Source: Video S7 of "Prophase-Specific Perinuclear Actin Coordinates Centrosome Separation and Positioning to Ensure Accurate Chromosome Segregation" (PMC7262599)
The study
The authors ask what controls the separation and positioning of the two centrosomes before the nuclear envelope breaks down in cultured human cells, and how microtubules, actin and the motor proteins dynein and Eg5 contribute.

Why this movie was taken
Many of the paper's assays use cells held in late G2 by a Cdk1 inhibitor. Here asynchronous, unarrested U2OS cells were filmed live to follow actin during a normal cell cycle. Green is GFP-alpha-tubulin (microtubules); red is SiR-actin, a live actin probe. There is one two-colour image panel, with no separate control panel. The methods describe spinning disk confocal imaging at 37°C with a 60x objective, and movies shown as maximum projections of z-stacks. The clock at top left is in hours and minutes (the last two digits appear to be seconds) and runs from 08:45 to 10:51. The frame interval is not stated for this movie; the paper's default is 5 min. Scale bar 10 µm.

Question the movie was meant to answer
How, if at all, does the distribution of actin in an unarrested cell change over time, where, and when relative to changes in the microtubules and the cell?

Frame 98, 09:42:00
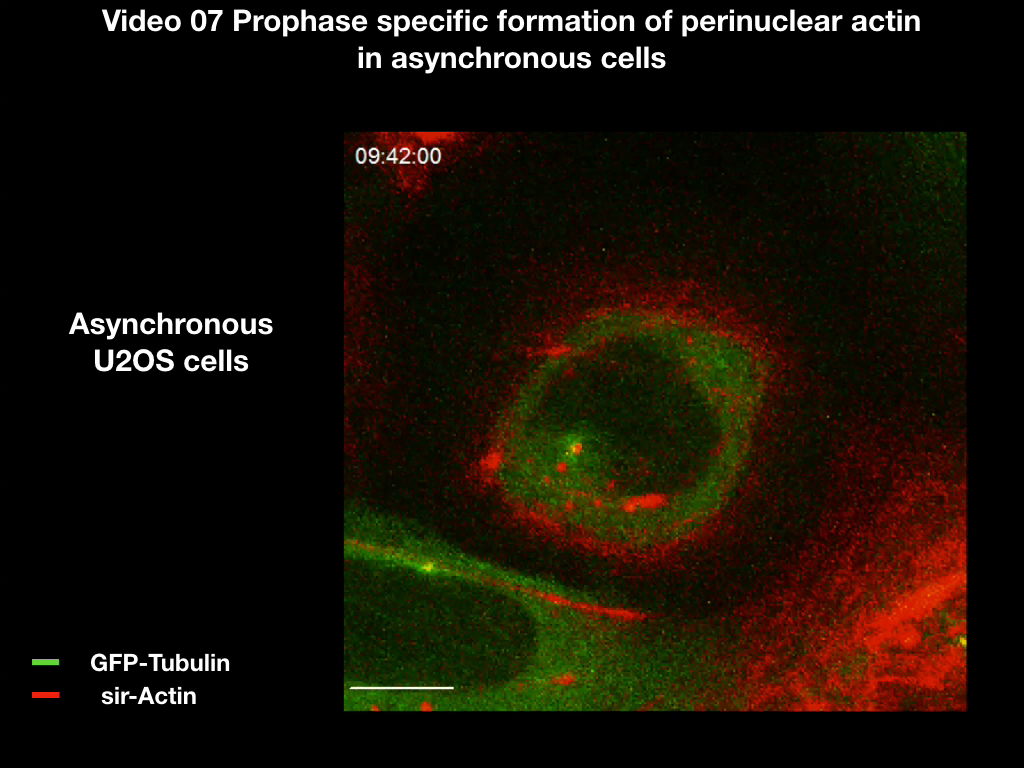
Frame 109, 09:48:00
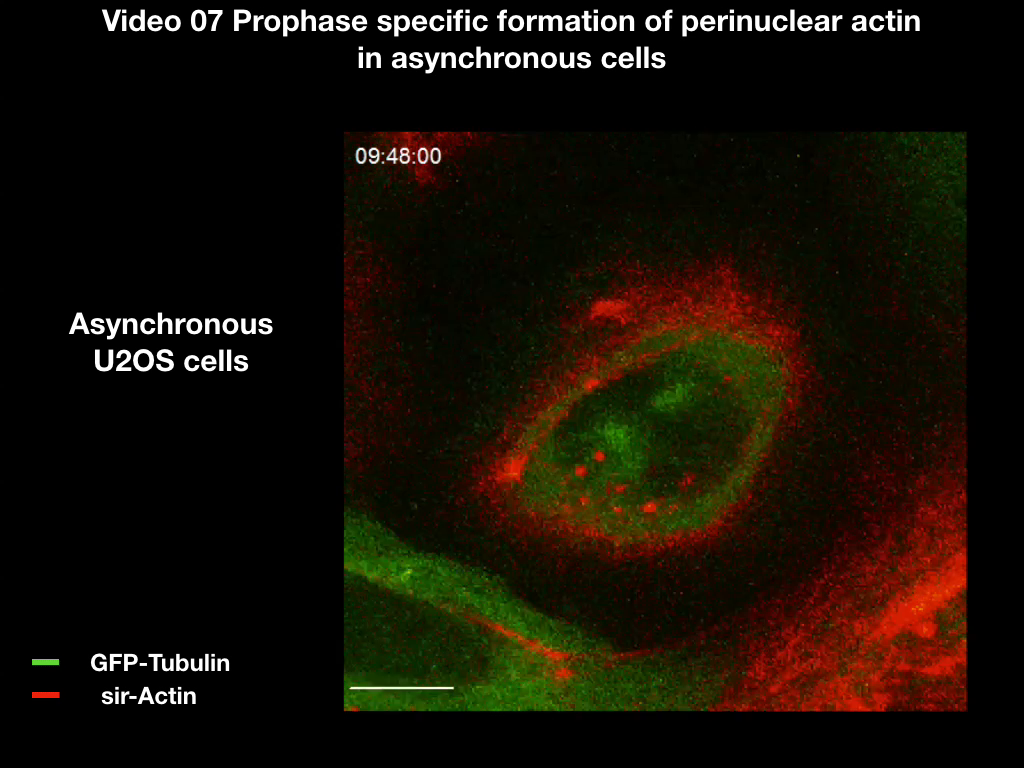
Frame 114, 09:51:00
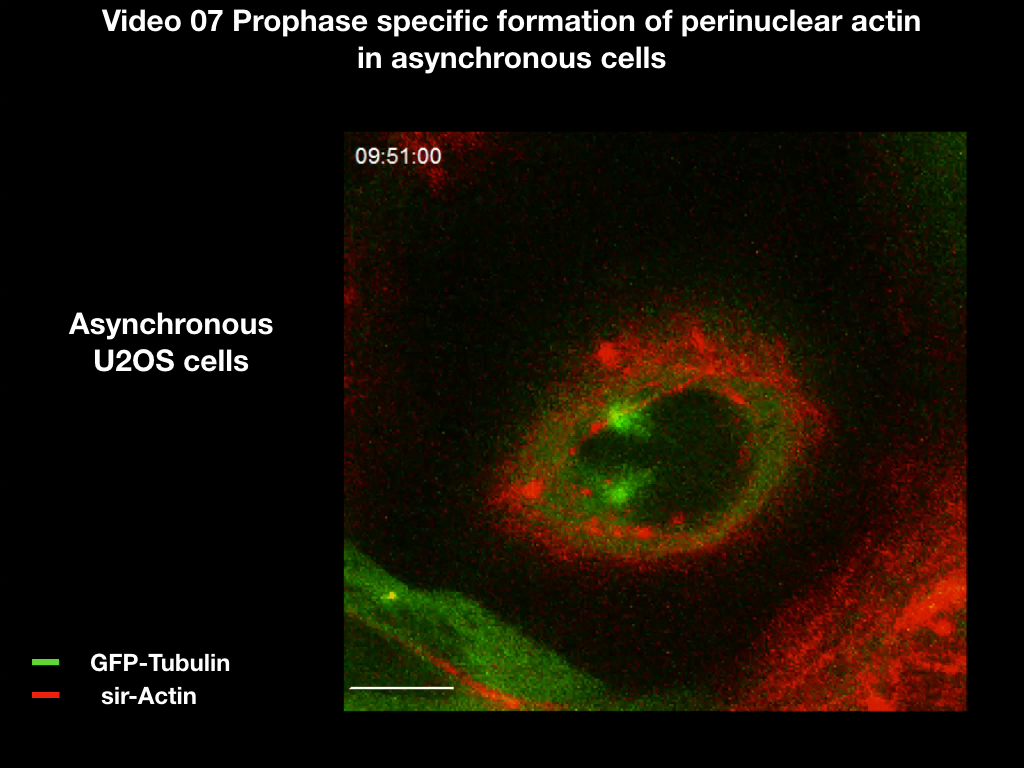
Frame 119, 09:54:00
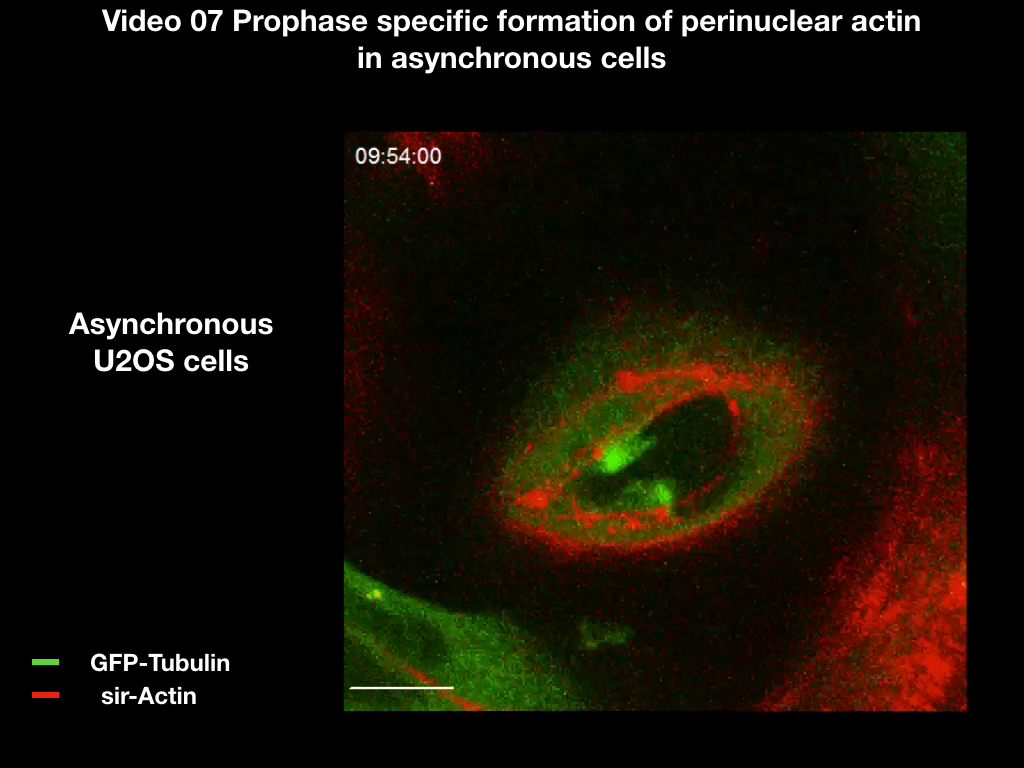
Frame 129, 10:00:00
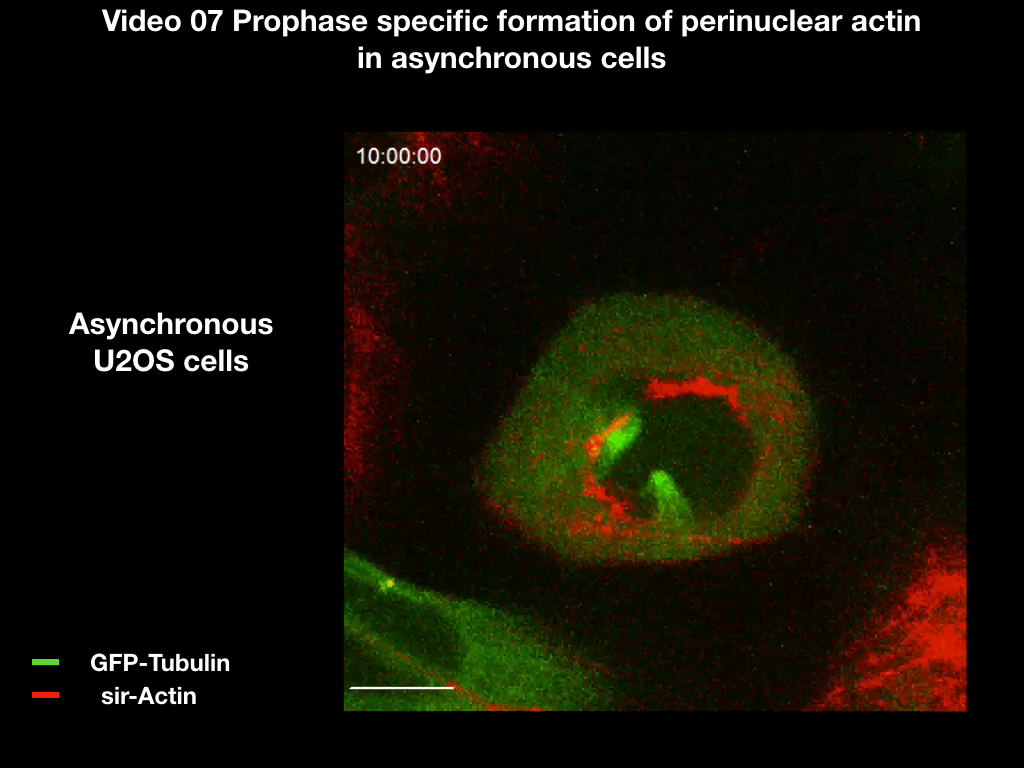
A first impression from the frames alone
Centrosomes may separate early, then close in before envelope breakdown and separate again in the spindle. Seen: one aster brightens at one side of the nucleus from 09:36 while tubulin thickens on the opposite side. At 09:45 a tubulin patch indents that opposite edge about 11 µm from the first focus. Two clear foci are about 7 µm apart at 09:48 and 4-5 µm apart at 09:57-10:03, then the spindle lengthens to about 13 µm by 10:15. Established: Eg5 normally drives prophase centrosomes apart. Inference: if the opposite patch was the second centrosome, prophase here included a net collapse. The closing phase overlaps the build-up of actin at the nucleus, so actin confinement or dynein pulling could oppose Eg5. Anaphase still began about 35 min after breakdown, so the cell tolerated it. Tilt of the pair and the uncertain identity of the 09:45 patch are the main weaknesses.

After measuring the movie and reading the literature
Centrosomes may drift closer before nuclear envelope breakdown
In one dividing human cell the two spindle-organising centres look closer together just before the nucleus opens than a few minutes earlier, but true 3D distance could not be measured, the largest step rests on one image, and the paper's own distance plots already show this kind of back-tracking.

The key test, three-dimensional tracking of a centriole marker, cannot be run on this movie. What follows is flat, projected spacing of tubulin foci.

When a human cell prepares to divide, Eg5 pushes the two centrosomes apart over the nucleus. The first reader proposed that here they separated early, came back together before the nucleus opened, then parted in the spindle.

The late part is seen. From 09:48 two foci are plain. Spacing is 6.2-7.1 µm at 09:48, 6.9-7.3 at 09:51, 4.7-4.9 at 09:57 and 5.6-6.1 at 10:00, the last image with an intact nuclear barrier. That is a modest, uneven fall. The spindle then lengthens to 11.1 µm by 10:15.

The large collapse needs the 09:45 patch, 11.6 µm from the bright focus, to be the second centrosome. Its compact signal beats 76 of 76 earlier rim maxima and 27 of 27 others in its own frame, and its site is empty when the second focus appears. Against this, a wider intensity measure does not single it out (9 of 76 ordinary maxima are higher), and the same sector holds no focus at 09:33-09:42. So early separation before 09:45 is not shown. A late split of the bright focus remains possible; it needs 2.2 µm/min against 1.8 for the patch, too close to decide.

Even with the patch accepted, projection may explain much of the fall: the cell rounds and the pair's axis swings by roughly 55 degrees in one interval (a check coordinates).

In all, projected spacing clearly falls before breakdown in 2 of 3 unarrested cells: this one, and one Video S1 cell going from 13.1 to 8.7 µm. The other Video S1 cell dips only 20%, then separates until about breakdown. In two sampled arrested cells spacing fluctuates by up to 19% or rises, so small dips mean little.

The paper already plots this behaviour in part. Figure 1A has falling post-separation traces among 37 unarrested cells, and Figure 7C puts control spacing at breakdown between roughly 3 and 22 µm. Figures S1 and S4 add nothing on this point. The text reports reversal when Eg5 is inhibited.

The suggested causes, actin confinement or dynein pulling, are untested. Mean actin peaks at 09:51, after the largest apparent fall, which does not favour actin as the trigger. This is a plausible example of known, variable and reversible centrosome spacing.

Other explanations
1. Pure projection: 3D spacing constant and tilt explains the fall, about 40% as sole cause (overlaps with the reading above). For: axis swing; 09:48 foci lie over or under the nucleus; stacks cover 7.7 µm. Against: 4.7-6.1 µm with both asters sharp at the nuclear edge at 09:57-10:00. The needed test (z positions) cannot be run.
2. Late separation: both centrosomes in the left focus until 09:45, split by 09:48, about 25%. For: left focus elongated and brightest at 09:45 (86k, then 65k + 38k); no earlier second focus in the far sector. Against: compact patch signal; needs 2.2 µm/min vs 1.8 for the patch after drift correction, near the top of Fig 1E. The speed gap is too small to decide.
3. Tubulin peaks are not centrosomes once asters become fans: may bias spacing by 1 µm or more. Smoothing scale alone changes it by up to 0.9 µm at 09:48 and 0.5 µm or less later.
4. True 3D congression against active Eg5: about 20%. Fig 1C shows reversal only with Eg5 inhibited.
5. Splice or repeated-frame artefact: repeats exist but each new image advances the clock; rejected.

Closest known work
Nearest: PMC7262599 (source, opened): same cell line and type of distance trace; falling post-separation traces in unarrested cells and reversal under Eg5 inhibition. Left as new: only this individual example, aligned to breakdown.
PMC10791920 (opened, passages): RPE-1 and U2OS; in U2OS centrosomes separate but miss the shortest nuclear axis before permeabilization, nucleus staying aligned with the cell almost until then. Angles; no spacing fall found in passages read.
PMC4490568 (opened, passages): Tiam1-Rac-Pak opposes Eg5 in prophase; MDCK II population distances, no reversal trajectory seen.
PMC8014196 (opened, passages): review of kinesin-5, nuclear dynein and rounding.
PMC13258745 (opened, passages): perinuclear actomyosin contraction after breakdown moves chromosomes; not pre-breakdown centrosome approach.

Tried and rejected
Wide integrated intensity as a centrosome test: rejected, 9 of 76 ordinary rim maxima exceed the patch; my earlier use of the 40k/38k match as support is withdrawn. Tubulin-rich sector from 09:21 as evidence of an early second centrosome: rejected, no compact focus there at 09:33-09:42. My earlier statement that the reader's 7 µm at 09:48 was too high: withdrawn. Drift-corrected speed: does not separate patch from split. Nuclear area segmentation unstable when asters crossed the nucleus, not used for shape. Early scripts failed or tracked clock, scale bar or off-nucleus spots; affected distances were rerun or recomputed from listed coordinates. Searches listed no paper summarised as a spontaneous pre-breakdown approach; only titles and openings were seen for papers not opened.

